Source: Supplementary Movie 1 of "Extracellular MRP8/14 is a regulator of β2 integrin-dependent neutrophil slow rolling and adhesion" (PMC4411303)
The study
The authors study the secreted myeloid protein complex MRP8/14 and the receptor TLR4 in leukocyte recruitment, using isolated neutrophils, flow chambers and intravital microscopy of mouse cremaster muscle venules.

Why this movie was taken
It is the isotype-control condition of a pair; the other movie uses a TLR4-blocking antibody. A C57BL/6 wild-type male mouse was pretreated with rat IgG2b isotype control plus pertussis toxin (PTx, which blocks Gαi-coupled chemokine receptors). One hour later TNF-α was injected into the scrotum; the cremaster was dissected after 2 h of TNF-α. Single greyscale panel, no fluorescent marker is mentioned; CCD camera, x20 water-immersion objective. Venules studied were 20-40 µm in diameter; no scale bar. The caption says 2 min were recorded, but the printed clock runs only from about 13:14:36 to 13:14:46, consistent with 248 frames at 25 frames/s.

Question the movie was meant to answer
How do leukocytes behave in the venule in this control condition, and how many, if any, are adherent?

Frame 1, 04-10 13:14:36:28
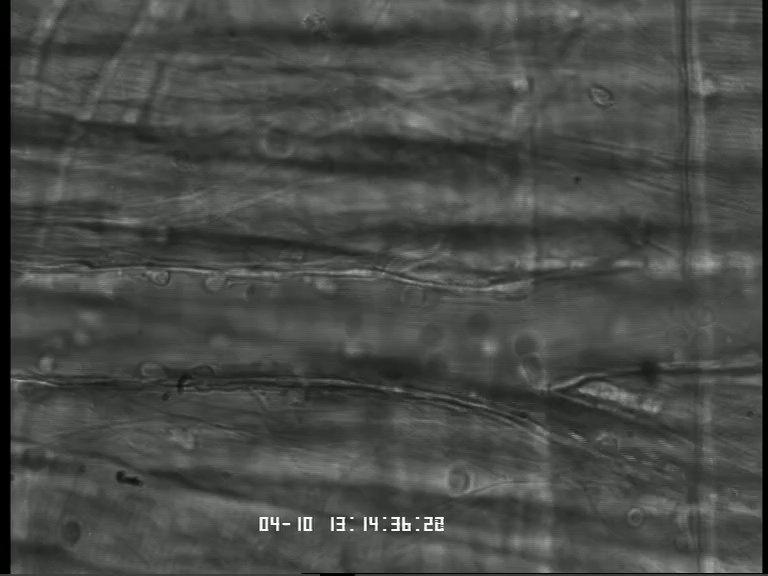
The vessel is a venule in mouse cremaster muscle, running between striated muscle fibres and dividing around a wedge of tissue. As this is a venule, the two branches probably drain into the wider trunk, though one frame cannot show flow direction. From other work, TNF-α makes endothelium display E- and P-selectin and ICAM-1. Selectins catch leukocytes and let them roll, and selectin binding also signals into neutrophils, partly activating the β2 integrin LFA-1, which slows rolling and favours arrest. Chemokines normally complete that activation through Gαi, but PTx removes this input, so remaining integrin-dependent slowing or adhesion should rely largely on other routes, including the proposed MRP8/14–TLR4 pathway. The isotype antibody leaves TLR4 unblocked, making this the reference state.

The endothelium is already holding leukocytes close: several round, refractile cells sit against both walls of the trunk, and a pair lies just beside the fork. Blurred discs within the lumen are probably leukocytes on the wall above or below focus, while the smeared lumen suggests flowing red cells. Round cells outside the vessel may be interstitial or emigrated leukocytes. Wall contact alone cannot separate rolling from adhesion, so no adherent count is possible yet; that needs cells tracked over time.

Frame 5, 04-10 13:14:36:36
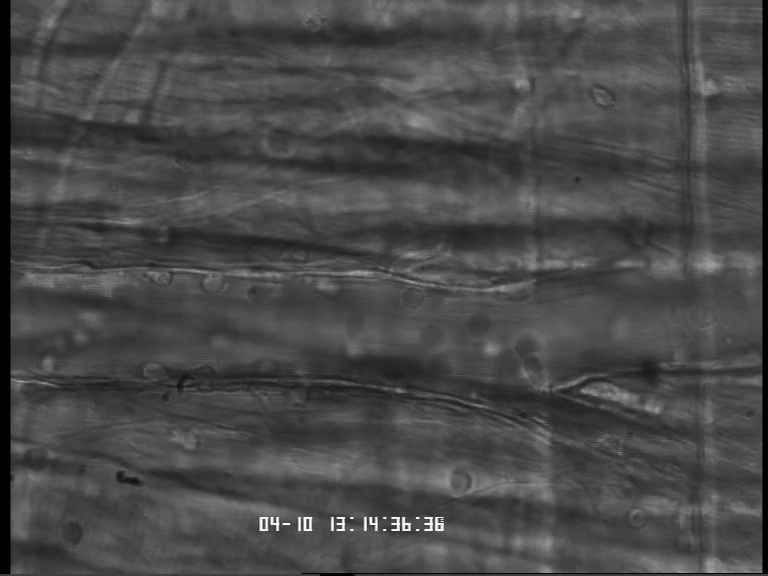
The endothelium already holds its leukocytes with unequal firmness. Over about 0.16 s, two round cells on the trunk wall facing away from the fork advance along it, away from the fork, by roughly 0.15 of a diameter, while the muscle and interstitial cells shift slightly the opposite way. Tissue motion therefore cannot explain the advance. Assuming cells 7-8 µm across, it is about 7 µm/s, far slower than free flow, so these cells are probably rolling on selectin bonds with some drag from partly activated LFA-1 despite the Gαi block. The movement is small and the speed correspondingly rough.

A neighbour farther down that wall, two cells on the opposite wall and the pair at the fork move nearly as the tissue does, as firmly held or very slowly rolling cells would. The interval is too short to call any of them adherent. The lumen still looks smeared, and fine streaks beside the lower branch seem to shift toward the trunk, weakly fitting drainage in that direction, though interlacing could mimic this.

The previous clock digits, read as :28, were probably :20, judging from the 0.04 s steps.

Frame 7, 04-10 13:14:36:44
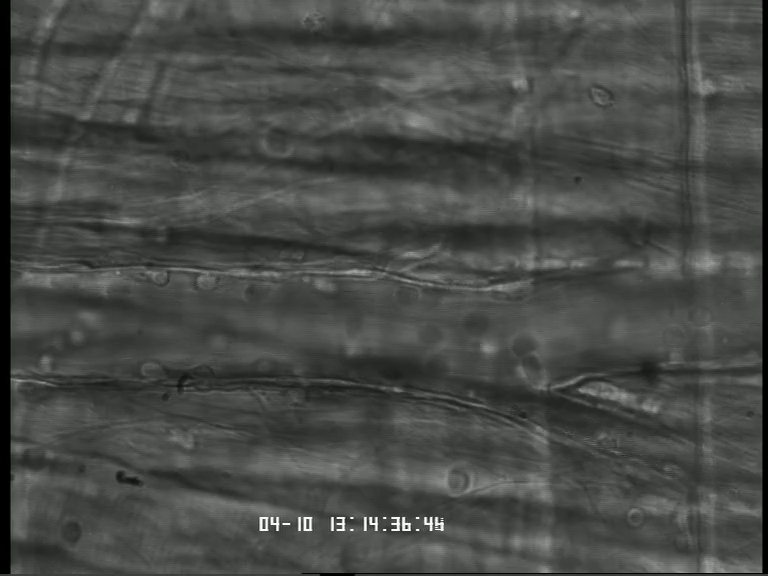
The two rolling leukocytes on the trunk wall facing away from the fork step forward together. Over about 0.08 s each moves away from the fork by about a fifth of a diameter more than the tissue does, while the held neighbour on the same wall and the two cells on the opposite wall shift only with the muscle and interstitial cells. The contrast between neighbours makes rolling more likely than jitter, although so brief a step, near 20 µm/s on the same size assumption, is a rough estimate. Selectin bonds probably break at the rear of each cell while new ones form ahead, letting flow push it along without release. That both cells step at once could reflect a brief rise in flow, or chance. The direction fits the branches draining into the trunk.

The paired cells at the fork move almost with the tissue, as firmly held cells or very slow rollers would. Adherence still cannot be counted, nor can any slowing be assigned to MRP8/14–TLR4 without the blocked condition.

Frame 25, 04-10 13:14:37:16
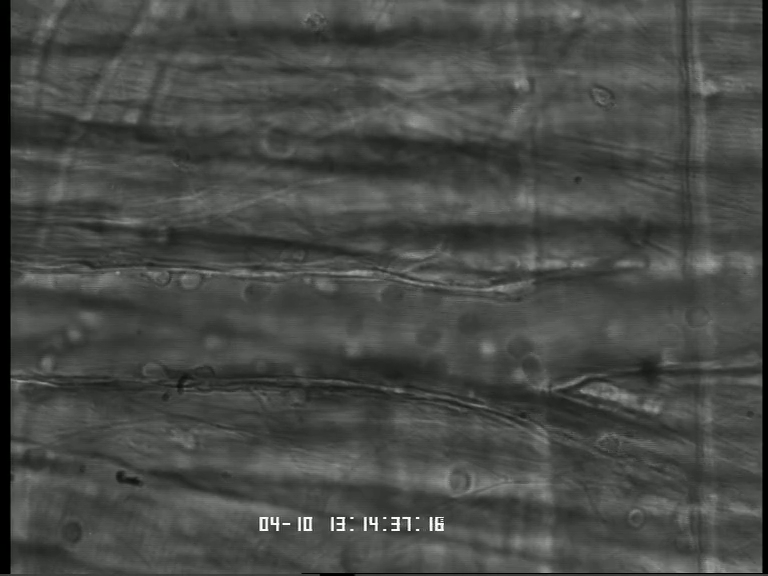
Rolling continues in a subset of leukocytes, so the endothelium is holding its bound cells with unequal firmness. Over 0.72 s, at least two round cells on the trunk wall facing away from the fork travel along the endothelium, away from the fork, by about 0.7 of a cell diameter. The tissue barely shifts. Assuming cells 7–8 µm across, that is about 7 µm/s, within the slow range for TNF-α-treated venules. The direction strengthens the case for the branches draining into the trunk.

A neighbour farther down the same wall stays put, as do two cells on the opposite wall, so flow is passing them without displacing them. They probably have more LFA-1 bonds, but could be between rolling steps.

At the fork, the leukocyte at the wedge tip holds while its partner creeps slightly trunkward. The stationary cells are adhesion candidates, but under a second is too short to count them as adherent.

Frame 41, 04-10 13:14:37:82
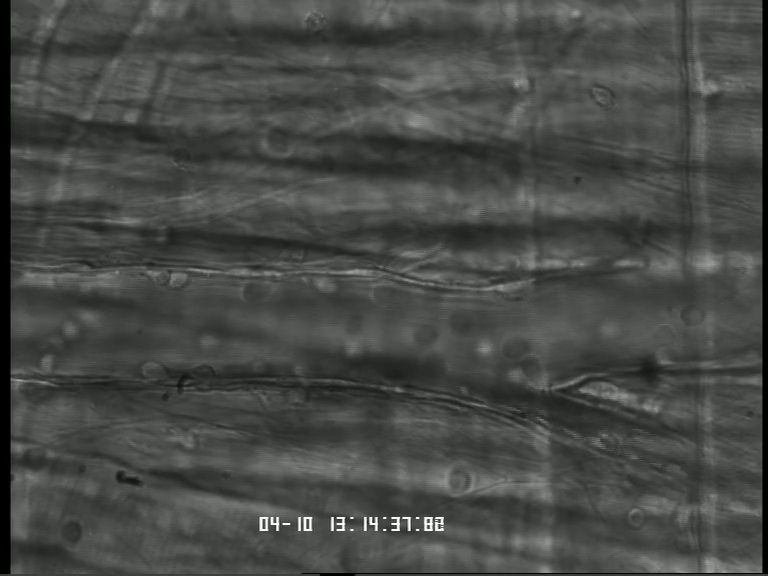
The endothelium keeps sorting its bound leukocytes into rollers and holders, and a roller now catches up with a held cell. On the trunk wall facing away from the fork, one leukocyte advances about half a cell diameter in roughly 0.65 s, comes up against the neighbour that has stayed put, and almost stops in the last quarter second. Before that it rolled at several micrometres per second on the same size assumption. The stall on arrival suggests the held cell obstructs it, though a pause between bond failures would look the same. A second roller farther up that wall continues at about 3-4 µm/s, so speeds differ under similar flow, probably reflecting different numbers of selectin and LFA-1 bonds.

The two leukocytes on the opposite wall remain in place, strengthening them as adhesion candidates, though not yet as an adherent count. At the fork, the outer cell of the pair creeps trunkward again while its partner barely moves.

In the branch beyond the wedge, two faint round leukocytes, already present at the start, advance toward the fork by about a fifth of a diameter each, or 2 µm/s. They are probably slow rollers on a wall slightly out of focus.

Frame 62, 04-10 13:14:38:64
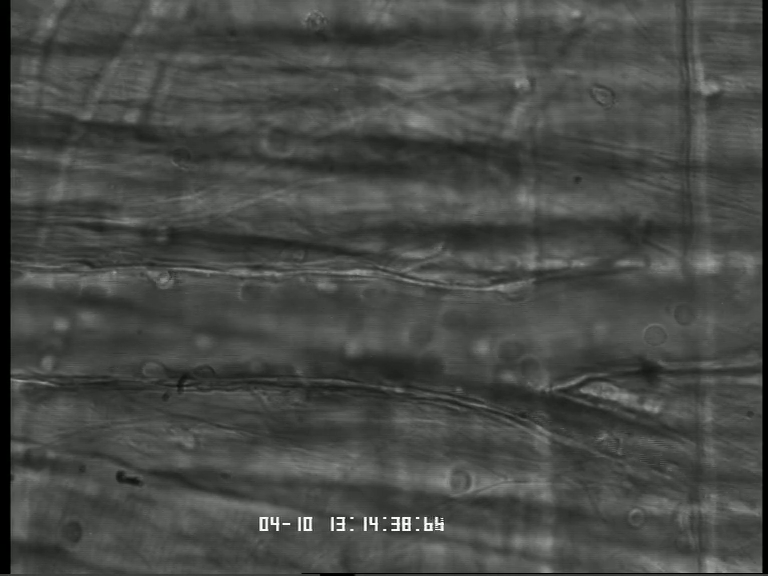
Contact with the held leukocyte slows the roller on the trunk wall facing away from the fork, then the roller climbs over it. Pressed against its neighbour, it creeps only about a quarter of a diameter in the first 0.6 s, near 3 µm/s on the same size assumption and less than half its pace on approach. In the last 0.2 s it quickens and slides across the lumen-facing side of the held cell until their outlines coincide. The held cell probably acts as an obstacle until flow tips the roller over it; transient bonds between the two leukocytes could add to the delay. The contact has not visibly dislodged the held cell.

In the branch beyond the wedge, the leading leukocyte sharpens in outline and advances about 0.35 diameter in 0.84 s while its neighbour covers about a quarter, roughly 3 and 2 µm/s, so both keep rolling slowly.

At the fork the outer cell creeps on while its partner stays, and the two cells on the opposite trunk wall still hold. About 2.4 s of holding strengthens them as adhesion candidates, but very slow rolling remains possible.

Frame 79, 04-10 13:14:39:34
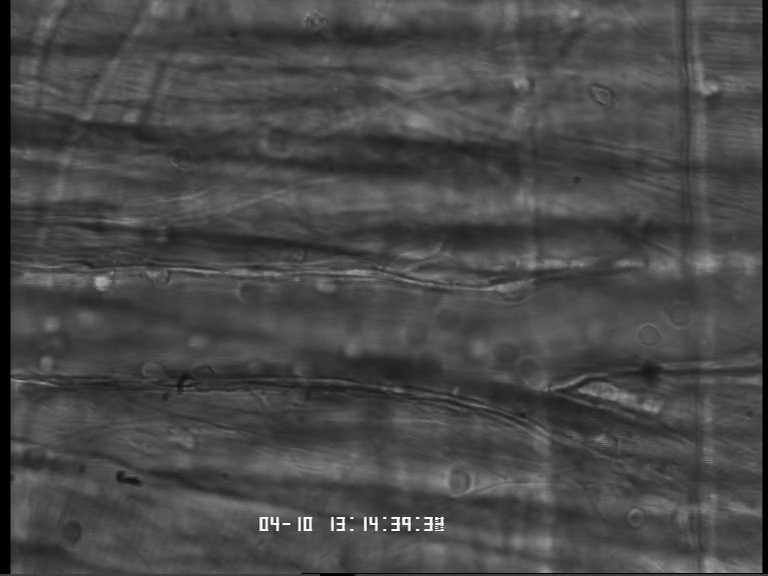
The endothelium keeps its hold on one leukocyte while another slips off past it. On the trunk wall facing away from the fork, the roller that had climbed onto the held cell clears it abruptly, covering almost a diameter in about 0.16 s, or some 40 µm/s on the same size assumption. It then runs on along the wall at about 25 µm/s, making 2.6 diameters in 0.68 s, far above the slow rollers' speed and with no matching tissue shift. The held cell reappears in the same place, so it was passed rather than displaced. Riding over the neighbour probably lifted the roller from most of its selectin and LFA-1 bonds and pushed it farther into the stream, so only a few short-lived bonds now brake it. Its greater brightness suggests a change in height, though focus alone could cause this.

The leading leukocyte in the branch advances about a quarter diameter and its neighbour less, at about 2-3 and 2 µm/s. The wedge-tip cell and two cells on the opposite trunk wall still hold. About 3 s of near-immobility strengthens their candidacy, but still does not establish firm adhesion.

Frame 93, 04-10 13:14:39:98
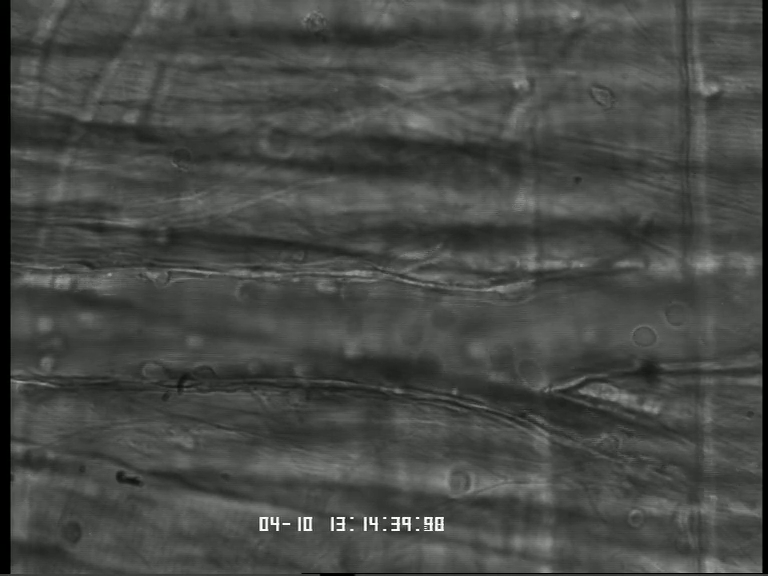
The fast-moving leukocyte probably stays in contact with the endothelium, because it neither leaves the wall nor reaches the speed of free flow. It covers about 1.7 more cell diameters away from the fork in 0.56 s, roughly 23 µm/s on the same size assumption. It barely moves at first, then advances faster and appears to slow again at the end. That uneven progress would fit a few selectin bonds forming and breaking, and makes a complete release less likely, though some positions are blurred. It also dims, consistent with a changing height or focus.

The leukocyte it left behind remains near its place. The two cells on the opposite wall still hold after about 3.7 s, so they remain adhesion candidates. In the branch, the leading leukocyte and its neighbour creep about 0.2 and 0.1 diameter trunkward, fitting slow rolling. Several blurred discs in the trunk hardly move, which supports attachment to the wall above or below focus.

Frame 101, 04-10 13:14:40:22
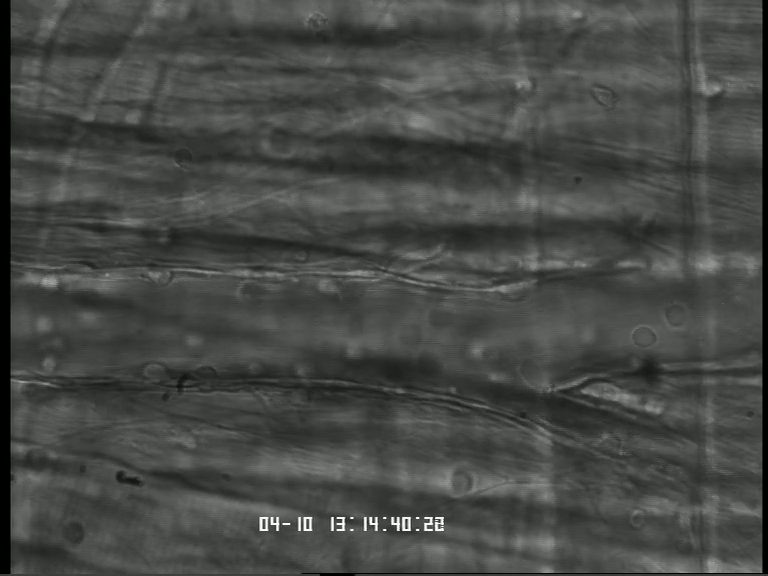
The endothelium begins to brake the leukocyte that had slipped past its held neighbour. Still close against the trunk wall facing away from the fork, it covers about half a diameter in 0.32 s, or some 12 µm/s on the same size assumption, roughly half its previous pace. New selectin bonds are probably catching it, and LFA-1 may add drag, although its outline is blurred and the speed is rough.

In the branch beyond the wedge, the two leukocytes hold almost the same places while the muscle and interstitial cells shift the other way, toward the branches. Relative to the tissue, both have therefore crept trunkward by less than a tenth of a diameter, about 1-2 µm/s. This is near the limit of measurement but fits continued slow rolling, with selectin bonds turning over.

The held cell on the first wall and the two on the opposite trunk wall shift only with the tissue. About 4 s of holding keeps these candidates alive, but still gives no adherent count, and the Gαi-independent route that may support them cannot be identified from this control alone.

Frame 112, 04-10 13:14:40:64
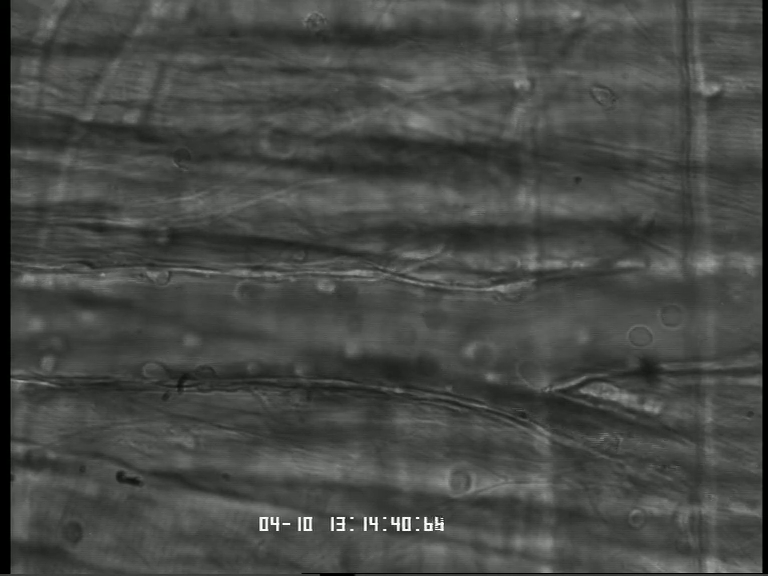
The outer leukocyte of the fork pair now breaks into faster rolling. Having crept away from the wedge-tip cell until now, it advances about half a diameter away from the fork in 0.44 s, near 10 µm/s on the same size assumption, and its dark disc slides onto the edge of a blurred bright cell ahead. The bright cell is also moving, by about a quarter of a diameter. Both are probably weakly tethered on a wall out of focus rather than carried in free flow; the overlap makes the exact paths uncertain.

The leukocyte that slipped past its held neighbour keeps rolling along the trunk wall facing away from the fork, by nearly a diameter, about 16 µm/s, and fades.

In the branch, the two leukocytes creep trunkward by about 0.1-0.15 diameter beyond the tissue shift. This supports slow rolling at roughly 2-3 µm/s, probably with LFA-1 adding drag.

The two cells on the trunk wall continuous with the lower branch move only with the tissue. After about 4.4 s they remain adhesion candidates, not yet an adherent count.

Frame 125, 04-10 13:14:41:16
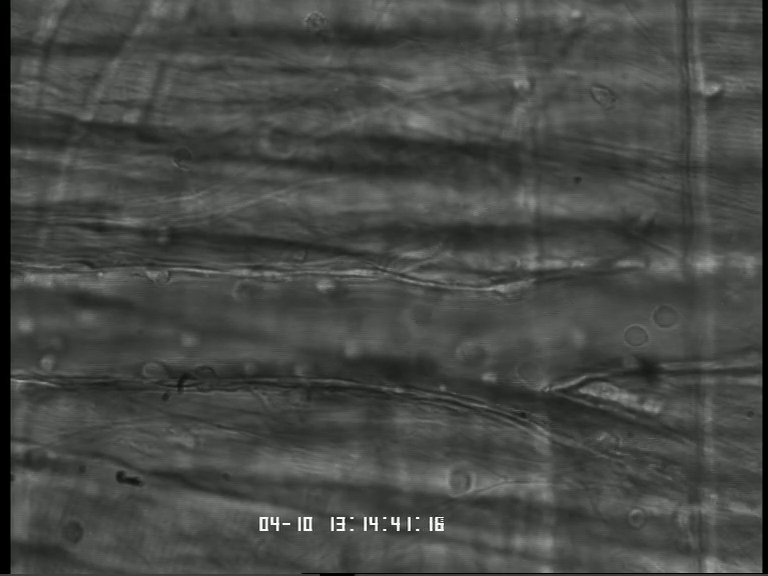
The endothelium keeps its leukocytes rolling slowly rather than letting flow carry them off. Over 0.52 s the two leukocytes in the branch beyond the wedge move trunkward by about a fifth of a diameter, while muscle and interstitial cells end almost where they began. That is about 3 µm/s on the same size assumption, so the slow rolling that was borderline before is now better supported.

Just trunkward of the fork, the blurred outline where the faster cell was last followed drifts about a third of a diameter, near 5 µm/s. If it includes that cell, new selectin bonds or LFA-1 engagement have probably slowed it; overlap prevents certainty.

The faint cell at the wedge tip and the two on the trunk wall continuous with the lower branch hold their places. After about 4.9 s, the two wall cells would have moved well over a diameter at the branch rollers' speed, so they are bound more firmly, probably through more LFA-1 bonds. They are stronger adhesion candidates, still not an adherent count.

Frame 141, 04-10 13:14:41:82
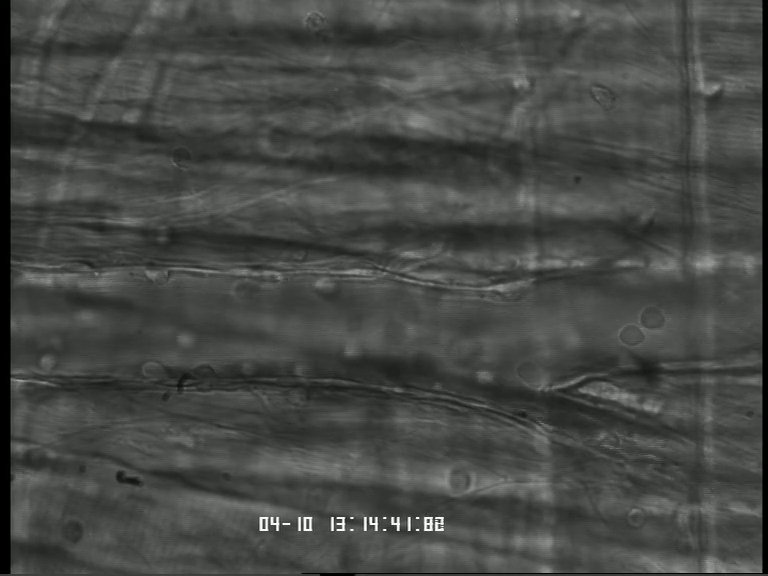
The endothelium slows its leukocytes unequally even where they roll side by side. In the branch beyond the wedge, the trailing leukocyte advances about half a diameter in 0.64 s while its leading neighbour covers only about a fifth, both at a fairly even pace, so the gap between them closes until their rims nearly touch. Muscle and interstitial cells barely shift. Assuming 7-8 µm cells, that is about 6 and 2 µm/s. The leader probably has more or longer-lived selectin and LFA-1 bonds. The trailing cell also lies farther from the wedge-side wall, where flow past it may be faster.

Just trunkward of the fork, the blurred leukocyte drifts on by about a fifth of a diameter and fades, consistent with slow rolling out of focus; detachment cannot be excluded.

The wedge-tip leukocyte and the two on the trunk wall continuous with the lower branch still hold. At about 5.6 s, these wall cells remain firm candidates for arrest despite PTx, but an adherent count would need longer observation.

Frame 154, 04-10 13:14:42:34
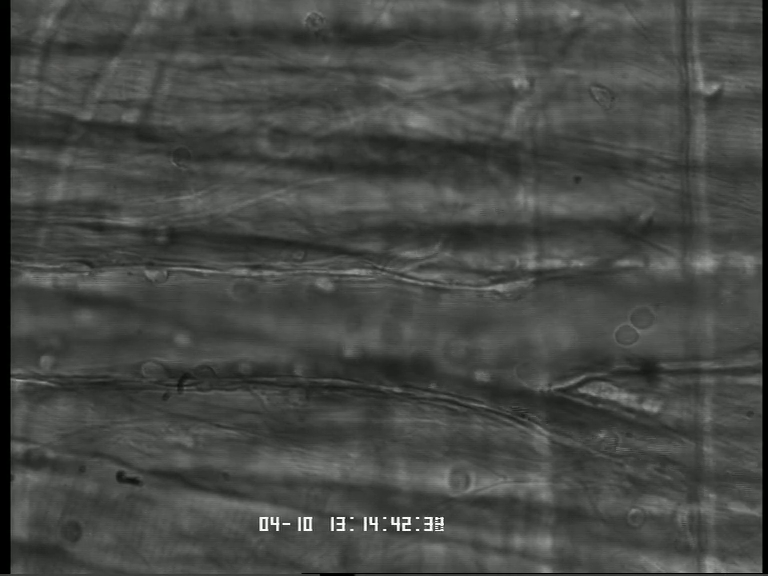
The endothelium again lets the trailing leukocyte catch up with its slower partner in the branch beyond the wedge, so their outlines now touch. Over 0.52 s the trailing cell moves trunkward by about 0.35 diameter and the leader by about 0.2, with little tissue shift: roughly 5 and 3 µm/s on the same size assumption. Both move faster toward the end of the interval. Shared acceleration would fit a small rise in flow past them as well as coincident failure of strained selectin bonds. The leader's lower speed probably still reflects more bonds, including LFA-1, or slower flow nearer the wedge. The cells may differ in height, so binding to each other is unproven.

On the trunk wall facing away from the fork, another out-of-focus leukocyte rolls about 0.4 diameter away from the fork, near 6 µm/s, while one ahead of it only creeps. The two cells on the opposite wall follow the tissue after about 6.1 s. They remain the clearest candidates for arrest despite PTx, though not an adherent count.

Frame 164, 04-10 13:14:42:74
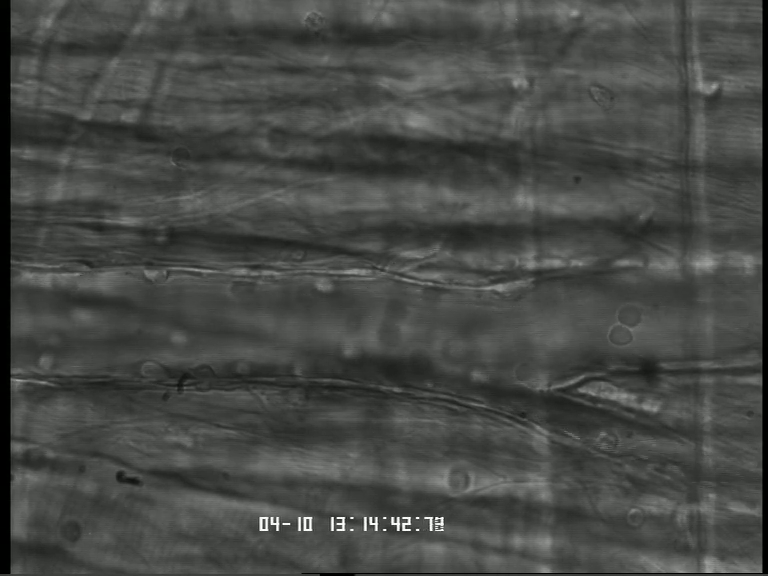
The endothelium lets the trailing leukocyte in the branch beyond the wedge draw almost level with its slower partner. Over 0.40 s the trailing cell covers about half a diameter and the leader about a quarter, while the wedge tip and interstitial cells stay still. That is roughly 9 and 5 µm/s on the same size assumption, both faster than before. The two cells quicken together, which would fit a rise in flow or shear in this branch at least as well as separate turnover of their selectin and LFA-1 bonds.

The outlines keep touching as the trailing cell comes round beside the leader, and its rim fades slightly. It could be pivoting against the leader or passing at another height; a push or a bond between them is possible but unproven.

The wedge-tip leukocyte and the two on the trunk wall continuous with the lower branch have not measurably moved. After about 6.5 s, those wall cells remain candidates for arrest despite PTx.

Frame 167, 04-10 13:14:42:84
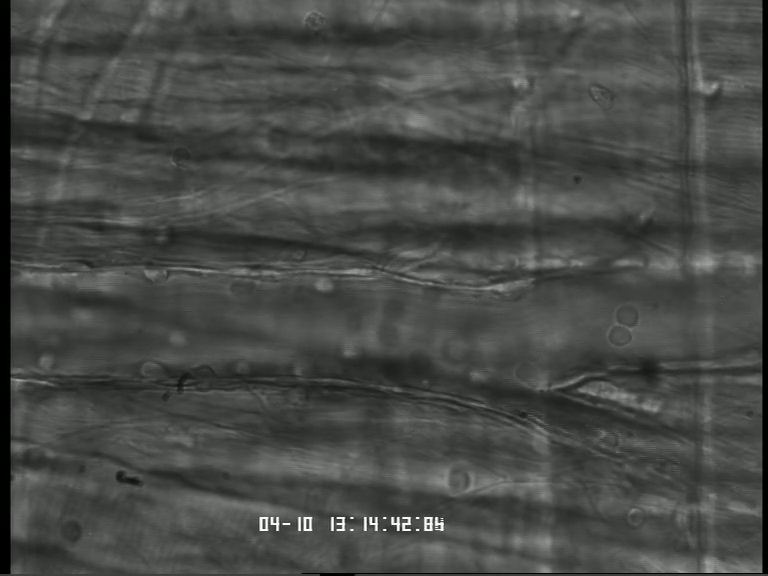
The endothelium barely changes its hold on the leukocytes over roughly 0.12 s, except that the trailing cell beyond the wedge keeps moving round its partner. It shifts trunkward by about a tenth of a diameter while the leader moves hardly at all and the interstitial cells stay still. This is near the limit of measurement, at roughly 6 µm/s on the same size assumption. The leader's faster spell thus appears not to have continued, which fits a hold that varies as selectin and LFA-1 bonds turn over. The cells' rims still touch, so the leader could be acting as a pivot, but a bond between them remains unproven.

Along the lower branch, fine streaks again shift toward the trunk much faster than any roller. They are probably red cells, which would fit drainage that way, though interlacing makes this weak evidence.

The wedge-tip leukocyte and the two wall candidates show no measurable movement; so short an interval adds little to the case for arrest.

